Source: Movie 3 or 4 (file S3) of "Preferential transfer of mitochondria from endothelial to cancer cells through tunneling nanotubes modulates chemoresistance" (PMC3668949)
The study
The authors grow human breast and ovarian cancer cell lines alone or with stromal cells (endothelial cells or mesenchymal stem cells), and use live imaging to study direct contacts between cells, including thin membrane connections called tunneling nanotubes.

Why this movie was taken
It appears to be one of the confocal time-lapse recordings made to follow how cells in culture interact. The listed caption (a 24 h culture of MCF7 and mesenchymal stem cells) does not fit the roughly one-hour clock and red fluorescence. The file is more likely either SKOV3 ovarian cancer cells alone, or MDA-MB231 breast cancer cells with eGFP-expressing endothelial cells; which one is unsure. Red is wheat germ agglutinin Alexa Fluor 594, which binds cell-membrane sugars. Green would be eGFP if endothelial cells are present; the nature of the small yellow-green spot is not stated. Single panel, 60 frames, clock 00:00:00 to 01:01:21 (read as h:min:s), so about one minute per frame. No scale bar is visible.

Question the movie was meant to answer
How do the membranes of neighbouring cells, and any connections between them, behave over about an hour?

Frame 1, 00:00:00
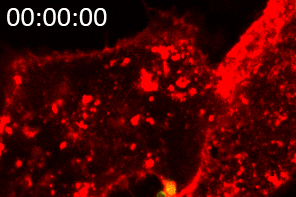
Two adherent cells lie side by side, probably both cancer cells: neither cytoplasm carries eGFP above the cell-free background, whereas endothelial cells in a companion recording fill brightly with it. Wheat germ agglutinin binds sialic acid and N-acetylglucosamine on surface glycoproteins, so it marks the plasma membrane and whatever membrane the cells have since taken in. In living cells, actin pushes the edge out into ruffles and filopodia while endocytosis carries labelled membrane inward to endosomes and lysosomes, and some of it recycles back. Tunneling nanotubes, known from other work as thin actin-containing bridges, can carry vesicles or organelles between cells. The recording will test whether such links or broader contacts form, persist or pass material over an hour.

The cells have already internalized lectin: the broad, flat cell holds many separate bright bodies, the largest clustered near its upper edge, most likely endosomes and lysosomes, some perhaps grouped. That edge bears a ruffle-like protrusion and a few fine filaments reaching into cell-free space. Its neighbour has a much brighter free margin, probably folded or steeply sloping membrane, and the two cells meet along a labelled border. No nanotube clearly bridges them. A small body beside the gap at the base of this border carries both signals, with a smaller green-rimmed one next to it; these could be cell fragments, vesicles or autofluorescent material.

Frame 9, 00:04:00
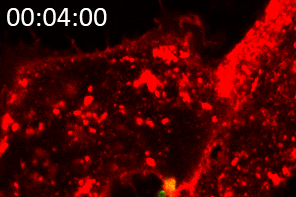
The broad cell is reshaping its free edge and shuffling its endocytic organelles over minutes, while its contact with the neighbour holds. The ruffle-like protrusion has become longer, looser membrane folds and filaments, and by 04:00 one curls back as a hooked loop over cell-free space. Fine filaments along the same edge change angle and position, as expected of filopodia driven by actin polymerization and retrograde flow. None visibly reaches the neighbour.

Inside, the two large lectin-rich masses stay near that edge but keep changing outline, with small bodies at their margins. This favours clusters of endosomes or lysosomes over single rigid bodies. Smaller ones rearrange between frames, probably by motor transport along microtubules with pauses and tethering, though some may simply leave the focal plane. Several now lie close to the cell border, but none can be seen crossing it. The dual-signal body stays at the border's base, so it is probably attached there.

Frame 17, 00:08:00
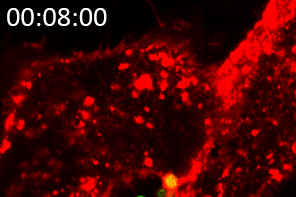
The broad cell is remodelling its endocytic system by splitting some clusters and tightening others. The mass nearest the free edge divides into two main bodies by about 06:00, then strings out into an irregular chain. The deeper mass becomes more compact and stays almost in place. Between it and the neighbour, scattered bodies gather into short chains; one briefly looks ring-like, either an endosome with a labelled rim or several vesicles around an unlabelled centre. Docking, fusion and fission, with motors pulling in opposite directions, would probably produce this, though movement through the focal plane may contribute.

At the free edge, the hooked membrane loop shrinks to faint fragments, so this protrusion was short-lived; it retracted, collapsed or left focus. A long filament now reaches the fold's remnants, but its other end is out of view, so it cannot be called a nanotube. The intercellular border persists without visible cargo crossing. At its base, the dual-signal body remains, beside a small, rim-bright green body, which suggests a vesicle or blebbed fragment.

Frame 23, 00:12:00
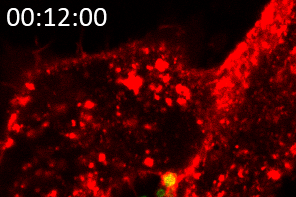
The broad cell is gathering endocytic bodies into its larger clusters while others come apart, so the traffic runs in both directions. Two small lectin-rich bodies approach the deeper mass and by 09:00 appear joined to it as a finger-like extension. This broadens into a lobe, and by 12:00 the mass is star-shaped and has moved away from the neighbour by about half its own width. That sequence fits motor-driven transport followed by tethering; fusion is possible but can't be resolved. The chain nearer the free edge draws into a compact body, while bodies toward the neighbour spread into a loose arc of separate vesicles. These clusters flank a rounded, lectin-poor zone, probably the nucleus, so they may occupy the perinuclear region where late endosomes and lysosomes often collect.

The free edge loses the long filament seen at 08:00. By 10:20 a new upright one stands on it, and by 12:00 a branched one as well, probably filopodia or retraction fibres. Neither reaches the neighbour. The border persists, though its upper part creeps toward the broad cell. The dual-signal body stays, with no visible transfer.

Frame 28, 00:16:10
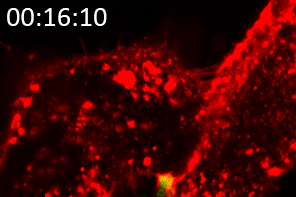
The broad cell keeps rearranging its perinuclear endocytic bodies, with compaction now strongest on the neighbour-facing side. There, separate bodies line up by 14:30, then draw into one dense body with a faint tail, as expected of motor-driven gathering and tethering; fusion remains unproven. The deeper mass keeps shifting away from the neighbour, stretching out a tapered lobe on that side until about 13:40; it then mostly rounds up and stays at its new place. The group nearest the free edge instead loosens into a hooked chain, so these clusters evidently don't mature in step.

The contact itself begins to give way. Near 14:30 a narrow dark slit opens at the top of the border, and by 16:10 thin labelled strands run alongside it, while the upper border keeps creeping toward the broad cell. The strands could be short bridges, membrane folds or retraction fibres where contact is loosening, but none visibly carries cargo. Free-edge filaments tilt, appear and shorten within minutes, fitting filopodial turnover. The dual-signal body loses its round outline, its green-rich part separating from a lectin-rich part, which suggests a deforming fragment or several overlapping vesicles.

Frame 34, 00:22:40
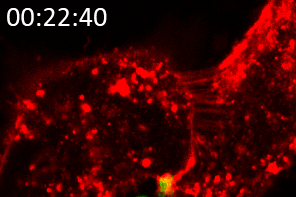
The broad cell is now backing away from the upper contact at its fastest pace so far, drawing the once-broad border into a ladder of membrane strands. At 16:10 only a few show beside the free edge; from 18:40 to 20:00 more appear deeper along the border, and by 22:40 a parallel series spans the zone. The broad cell's edge sharpens into a thin line, and midway down the contact the distance from it to the neighbour's dense membrane about doubles between 18:40 and 22:40. That dense margin no longer extends as far down. Straight strands crossing the widening zone suggest tethers under tension, probably retraction fibres held by remaining adhesions. This favours loosening over nanotube outgrowth, though the deeper strands could be surface folds. Small bodies lie near some strand ends, but none is seen crossing.

In the broad cell, the dense neighbour-facing body breaks up after 20:00 into smaller bodies trailing toward the border, so its compaction was reversible. At the border's base, the dual-signal body persists. Another green body flickers in and out of view in the gap beside it, brightest at 21:20, as one did near 08:30 and 13:40, so it is probably loose material moving through the focal plane.

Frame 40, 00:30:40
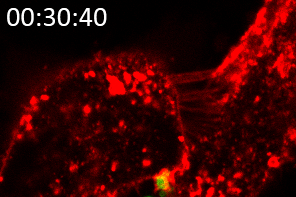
The broad cell keeps retracting from its neighbour, stretching the membrane strands rather than breaking them. Withdrawal stays fast until about 25:20, then slows. The upper contact edge moves back about twice as far as the lower end, so the border tilts, and the gap crossed by the strands widens by about half; the neighbour's dense margin barely shifts. The top strands merge or align into a straight, taut bundle above an open slit that darkens almost to the level of cell-free space, and lower ones fan toward the neighbour. This strengthens the retraction-fibre reading: actomyosin contraction probably pulls the cell body back while residual adhesions hold the tethers, though a nanotube drawn out between separating cells would look similar here. The lower fan crosses still-labelled membrane, so its strands may be folds over a thin lamella.

The cell's opposite margin also sharpens and draws slightly inward, suggesting overall contraction. The deeper endocytic mass shifts only a little farther from the neighbour, while small bodies crowd around it and probably dock. A small body stays against the border from about 28:00 without crossing. The dual-signal body still sits at the border's base.

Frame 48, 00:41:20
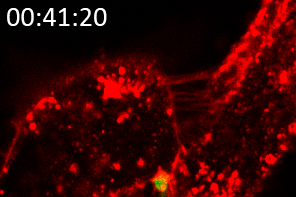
The broad cell keeps contracting, more slowly at the contact than in the last interval, and the membrane strands still hold. Its contact edge backs away a little further, and the border's lower corner now moves about as far as the edge above it, so the anchorage there is slipping. The top bundle stays taut. Below it, a few strands remain distinct while the deepest fan fades, probably by detaching, flattening or leaving focus. The opposite margin draws in to a straight edge with a corner, as expected of cortical tension between discrete adhesions. The neighbour is remodelling too: its dense margin opens around lectin-poor gaps by 41:20, and its far margin also draws in, so both cells are narrowing.

The deeper endocytic mass absorbs or tethers nearby bodies. By 40:00 a row of them stretches toward the bundle's root, then shortens without entering it. From about 36:00 a body sits against the border beside a lower strand's foot, but does not cross. Proximity to strands has thus not led to visible transfer. The dual-signal body stays put.

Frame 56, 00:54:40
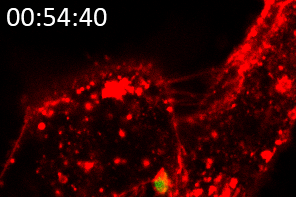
The broad cell's retraction at the contact has nearly stalled, while the neighbour's side now remodels the link. The contact edge hardly moves, but from about 51:20 the neighbour's dense margin draws back beside the top strand. The top bundle thins to a faint, longer strand, probably by losing or merging fibres, with bleaching adding to the dimming. Lower strands now bow and converge, so tension has probably become uneven as attachments shift. One carries a small lectin-rich swelling at 48:00, and another shows closer to the neighbour at 51:20 to 53:00; frames are too far apart to tell whether anything moved along the strand. From about 49:40 a diffuse membrane band strengthens between the neighbour and the broad cell's border, and by 54:40 it joins the neighbour's margin, perhaps as a fold or renewed lamellar contact. This turnover still fits retraction fibres better than stable nanotubes.

The border's lower bend straightens and partly separates from the dual-signal body, which becomes tapered but stays near the base. The opposite margin's corner keeps moving inward, so contraction continues there. The deeper endocytic mass elongates as satellites join its neighbour-facing side, while the body at the border stays put, again without visible transfer.

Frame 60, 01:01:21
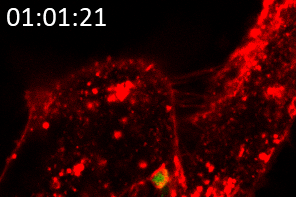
The two cells stay tethered as their remaining contact loosens. The neighbour's membrane band, which reached the broad cell's border until 56:21, ends short of it from 58:01, leaving a gap crossed above by thin strands. The top strand resolves into two by 01:01:21, so the bundle has probably splayed. The band was therefore not a lasting renewed contact, and the strands still read best as retraction fibres. The broad cell's border is now a clean, taut line, with membrane thickened toward its base.

At the broad cell's opposite corner a diffuse sheet fills in past the dense streak from 58:01 while the margin below it keeps drawing in; this is probably a small new lamella, unless the focal plane shifted. The deeper endocytic mass loses the satellites strung toward the border after 56:21, then shrinks to a smaller cluster. Vesicles may disperse, or the same focal shift may hide them. Farther from the free edge, another cluster compacts and gains a chain of bodies, so gathering continues locally.

The body at the border and the dual-signal body remain. The hour ends with persistent links but no visible transfer.

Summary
Wheat germ agglutinin marks the surface membrane of two adherent cells and the membrane they have internalized, so contact and endocytic traffic can be followed together. At the start the cells share a broad upper contact, and the broad cell extends ruffles and filopodia. By 12:00 its ruffle has collapsed, while endocytic clusters gather and split, probably through motor transport and tethering. From about 14:30 the upper contact loosens, and by 22:40 parallel membrane strands span it. The broad cell retracts fastest between about 17:00 and 25:20, then more slowly, probably by actomyosin contraction against remaining adhesions. It stretches the strands, and the uppermost become a taut bundle. Retraction at the contact nearly stalls after 41:20, although the opposite margin keeps drawing in and the neighbour's far margin draws in too. The neighbour then remodels its side, and a membrane band reaches the broad cell's border but withdraws by 58:01. At 01:01:21 thin strands still link the cells.

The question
The movie answers this partly. Neighbouring membranes remain dynamic, and the links appear as a broad contact loosens (14:30 to 22:40), rather than by visible outgrowth across open space. As a group they last at least 45 minutes while individual strands merge, fade or splay (30:40, 41:20, 01:01:21). No labelled body can be followed across, even when one sits near a strand's foot from about 36:00; brief swellings on a strand at 48:00 to 53:00 can't be traced. Retraction fibres fit well, but nanotubes also form by dislodgement, when touching cells move apart, and are defined by hovering above the substrate, containing actin and being open-ended (PMC13237313). The top strands cross a gap as dark as cell-free space in this plane, yet a single focal plane cannot settle those three criteria, and unlabelled cargo would be invisible. Neither cell contains eGFP. Two companion files fit captions listed for the file after them, so this is probably the ovarian SKOV3 recording, captioned as nanotube formation after large membrane adhesion.

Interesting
1. The broad cell shifts from protrusion to contraction: its ruffle and filopodia dwindle before most of the retraction, and later the neighbour narrows too. This could reflect a switch from Rac-driven to Rho-driven actin activity, or light damage; lectin signal inside the neighbour falls by about half, as bleaching would cause. I am fairly confident of the change, not its cause. Rho and Rac biosensors, ROCK inhibition and lower light doses would test it.

2. The dual-signal body changes from mixed signal (00:00:00) to a green-rich core within a lectin-rich rim (01:01:21), close to the cell membranes. It could be a fragment being wrapped or engulfed, but focus or bleaching could mimic this. Confidence is low; z-stacks, a membrane-impermeant dye and spectral imaging would help.

3. The broad cell's large endocytic mass moves inward mostly between about 07:30 and 13:40, before the fastest retraction of the contact edge, and shifts much less during it. Simple drag by the contracting cell therefore explains little of this move; motor transport toward the cell centre is a better guess. The timing is clear, the cause is not. Lysosome labelling, combined separately with myosin inhibition and microtubule disruption, could separate the two.

